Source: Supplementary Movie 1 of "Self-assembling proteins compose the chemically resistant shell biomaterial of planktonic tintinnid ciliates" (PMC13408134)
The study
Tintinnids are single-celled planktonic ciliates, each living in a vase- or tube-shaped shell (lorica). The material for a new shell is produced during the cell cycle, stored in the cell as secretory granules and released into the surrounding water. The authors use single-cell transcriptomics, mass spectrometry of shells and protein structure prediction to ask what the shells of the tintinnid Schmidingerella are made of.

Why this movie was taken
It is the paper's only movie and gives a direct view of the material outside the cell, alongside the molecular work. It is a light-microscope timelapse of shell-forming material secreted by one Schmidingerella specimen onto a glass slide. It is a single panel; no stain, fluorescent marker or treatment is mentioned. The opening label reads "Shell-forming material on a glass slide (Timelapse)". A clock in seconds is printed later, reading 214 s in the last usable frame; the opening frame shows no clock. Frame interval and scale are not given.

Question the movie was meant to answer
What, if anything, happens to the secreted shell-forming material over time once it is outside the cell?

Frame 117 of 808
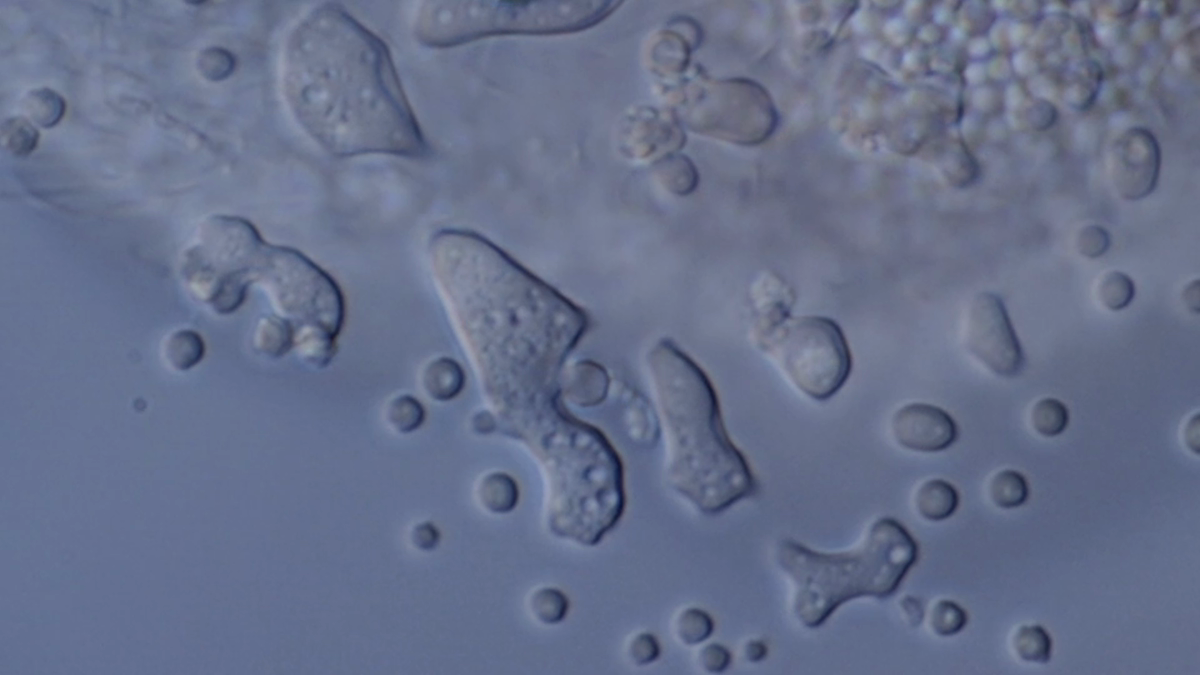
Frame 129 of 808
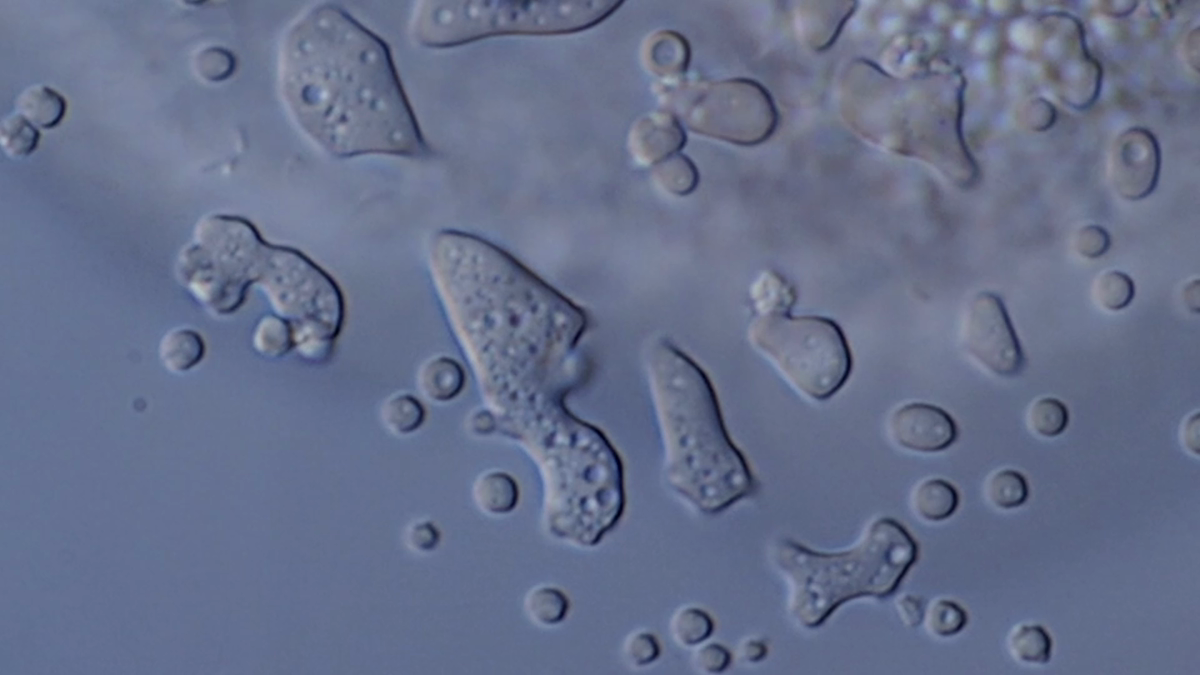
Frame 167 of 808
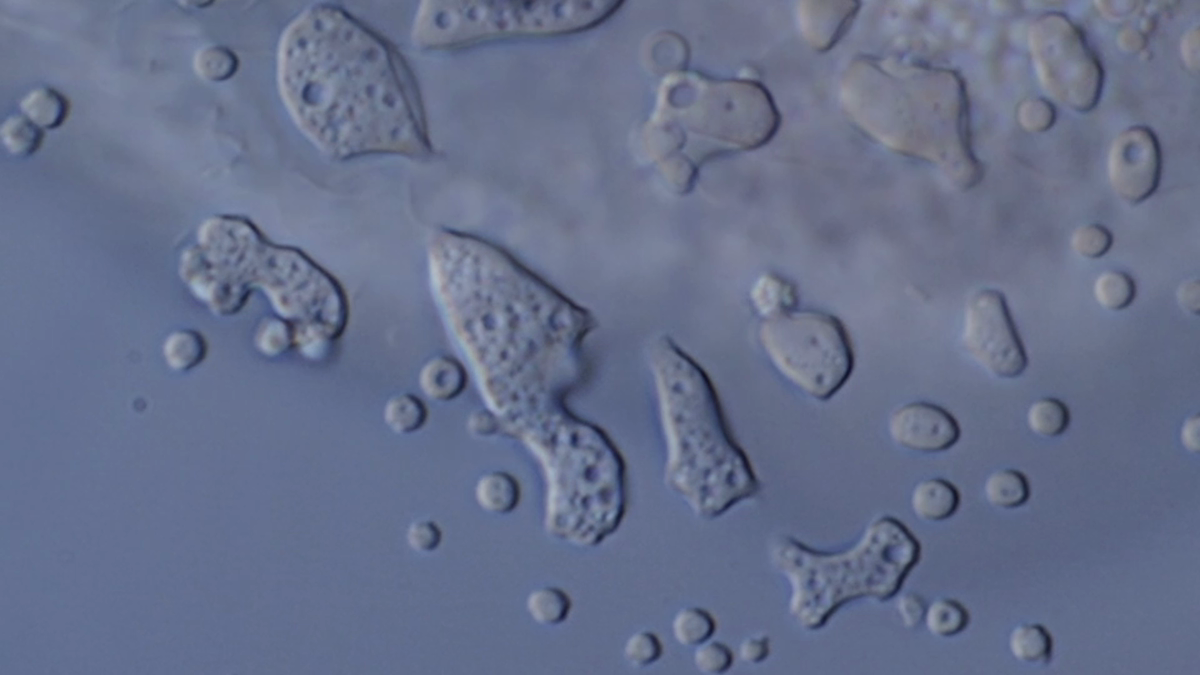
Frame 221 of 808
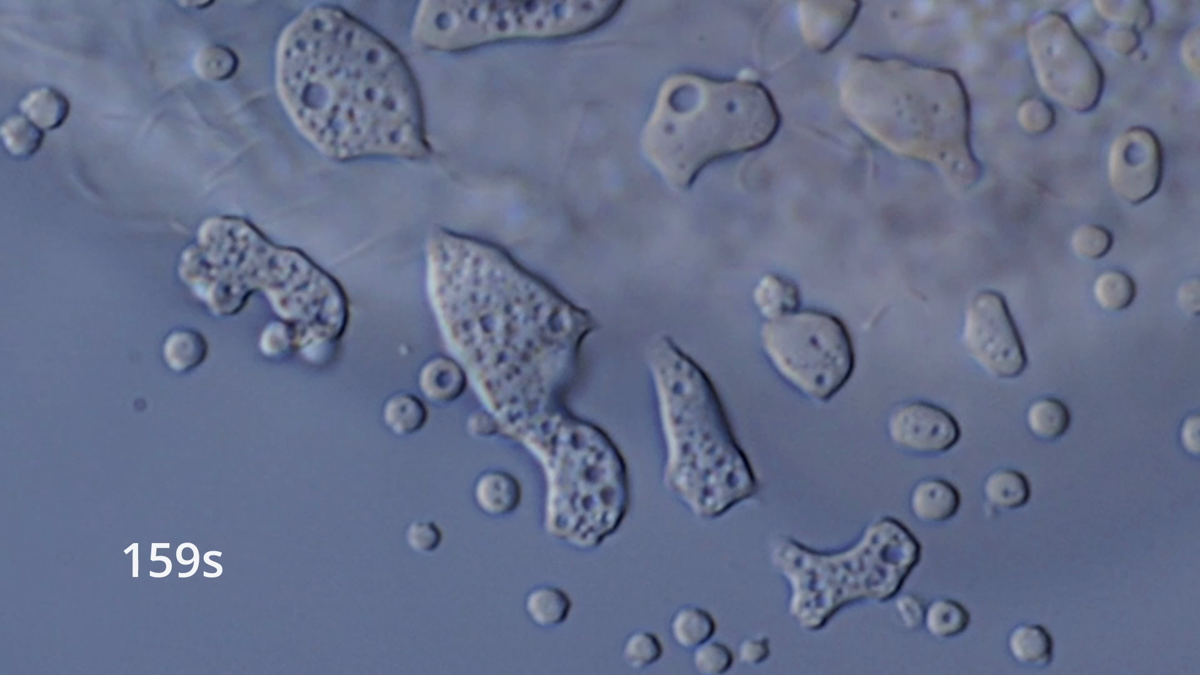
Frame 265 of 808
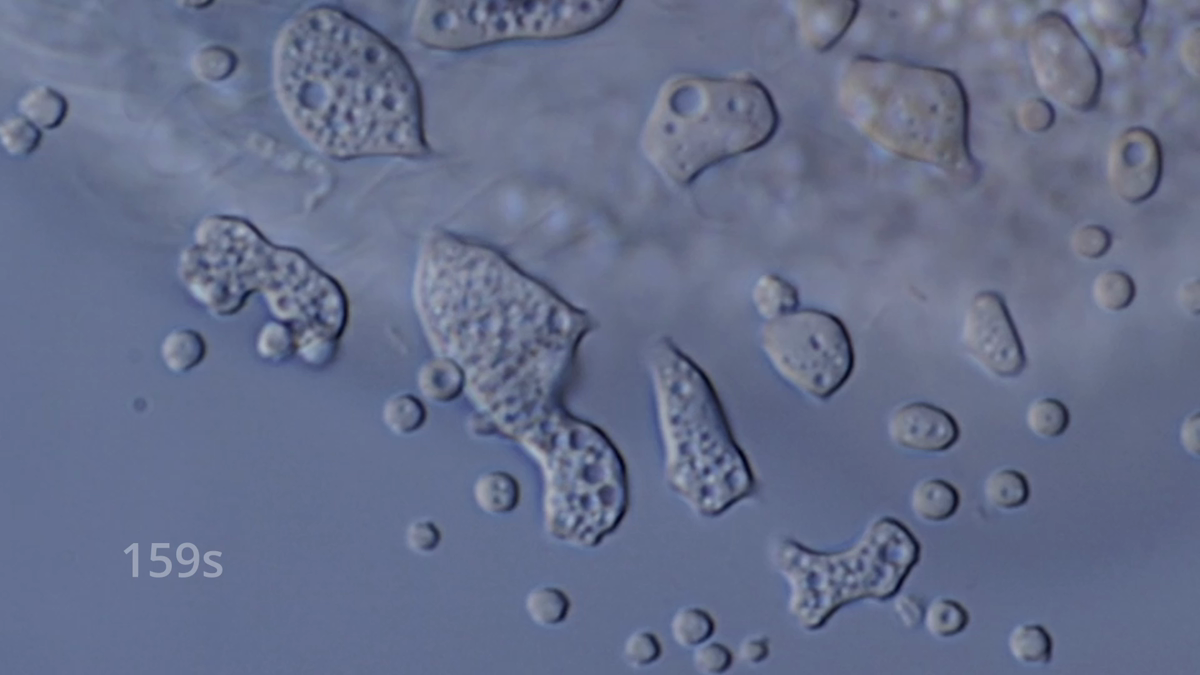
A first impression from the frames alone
Foaming and footprint expansion come apart: most bodies fill with chambers without widening. Seen: the wedge-shaped sheet and three-armed body become packed with chambers while their outlines stay nearly the same. The long sheet's lower lobe foams early and keeps its width. Clear widening is concentrated on one side of the long sheet's upper lobe, first obvious around frame 265, while its opposite corner stays put. Inference: chamber formation need not increase projected area. It may be internal phase separation at nearly constant volume, or swelling upward in bodies held by the glass, with the upper lobe widening because one contact edge came free. This weakens the earlier reading that the bodies in general widen as they foam.

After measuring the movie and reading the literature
Shell material foams more than it spreads sideways
On glass, blobs of freshly secreted tintinnid shell material fill with tiny chambers while most change little in outline; one lobe of the largest blob clearly bulges on one side, and at least one other blob probably widens too.

The cause was not testable here: there is no height, adhesion or volume measurement, one specimen, and one movie. Two results also go against the first reader. The upper lobe is not the only body to widen, since the top-left body gains 12-23%. And if the late grey skirt is counted as body, all 11 traced regions grow by 7-23%.

What survives is narrower. Secreted tintinnid shell material fuses on glass and fills with chambers. The authors describe this as swelling, and their 2025 study says fused granules 'distinctly expand' as they turn foamy. By the crisp, chambered edge, 8 of 11 foaming regions keep their area within 5% between frames 185 and 807, and 3 of 11 exceed that: three-armed body 8%, top-left 12%, upper lobe 18%. Over the movie the texture of the wedge, three-armed body and lower lobe roughly doubles, although the lower lobe did most of this before frame 185. Area gain shows no positive relation with texture gain over the 11 regions (Spearman -0.69 or -0.06), so the stated refuting test, expansion in proportion to chambers, is not met. Texture depends on focus, so this is weak. A dilation control shows the automatic edge method would register a 10% widening in four of five bodies tested; it failed in the top-left body, whose automatic value is discarded.

The upper lobe is the clearest widening, at 14-18% by every retained method. Its north-west edge moves about 4 px by frame 231, 18 px by 265 and 28 px by the end, while its north-east edge retreats slightly and the east corner stays. Neighbouring granules move at most about 3 px, so drift or refocus does not explain it.

My preferred reading, about even odds, is that sticky bodies are held by their contact outline, chambers take up water, and volume goes mainly upward, with one free or freed edge in the upper lobe. The persistent corners, the one-sided step and the late skirts fit. The top-left body, which widens without a visible step, and the top-middle body, which fills its notches, fit less well. Modest swelling in all directions, constant-volume demixing and early hardening remain open. The calculated 4.5-fold swelling of real shells argues against constant volume in general, but not for this slide.

Fusion, foaming and swelling are all already published, probably from this very recording. The remaining addition is a modest qualification: the movie does not by itself show strong sideways expansion in most foaming bodies. Confocal height on sticky and non-stick glass would settle it.

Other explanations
1. Modest swelling in all directions: about 20%. For: the outer-edge bound is above 1 in 11 of 11, and a 10% wider outline would mean about 15% more volume if growth were equal in all directions. Against: crisp edges within 5% in 8 of 11; no positive relation with texture.
2. Internal demixing at nearly constant volume: about 15%. For: crisp footprint; the paper proposes phase separation. Against: calculated 4.5-fold swelling and the seawater-infiltration hypothesis. Not excluded here.
3. Early hardening fixes the outline without glass adhesion: about 10%. Against: top-middle outline stays mobile, upper lobe still bulges.
4. Focus or edge artefact: about 5% as the source of the upper-lobe bulge (nearly 30 px v 3 px drift), but it makes areas of other bodies uncertain by 5-15%.
5. Uptake of neighbouring granules in the upper lobe after frame 185: unlikely; the western granule remains a whole ring.

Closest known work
Nearest, PMC12235346 (relevant sections opened; figures not viewable): Fig. 9 is an interference-contrast timeline with 0 s and 46 s panels, apparently this recording or a sibling. It reports fusion, chamber formation, 'only fused granules distinctly expand by obtaining a foamy structure', limited swelling of isolated granules, and a seawater-influx hypothesis. Same: foaming of fused material. Left as new: measured footprints, showing little or no widening of the crisp edge in most fused bodies and no positive relation with foaming.
PMC11853588 (passages opened): at least 4.5-fold calculated volume increase; no time course.
PMC10275875 (passages opened): vacuoles in DNA droplets, droplets swell as vacuoles approach droplet size; an enzyme-driven analogue.
PMC11733949 (opening only): condensate volume is hard to measure because of wetting.

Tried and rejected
Threshold and watershed areas: failed on weak edges and merged bodies. Propagating tracker: leaked at neck, skirt and touching granules; its large growth values (+10 to +45% in main sheets) go against my reading and are reported but not trusted. Fixed-line kymographs: only three or four lines hit bodies. Single-line edge detection: jumped to chambers in the three-armed body and in the lower-right and east-corner lines. Snapped area of the top-left body: failed its dilation control. Rates: not given, because the file looks like stills joined by dissolves with sparse clock labels. Hand traces were not blinded.

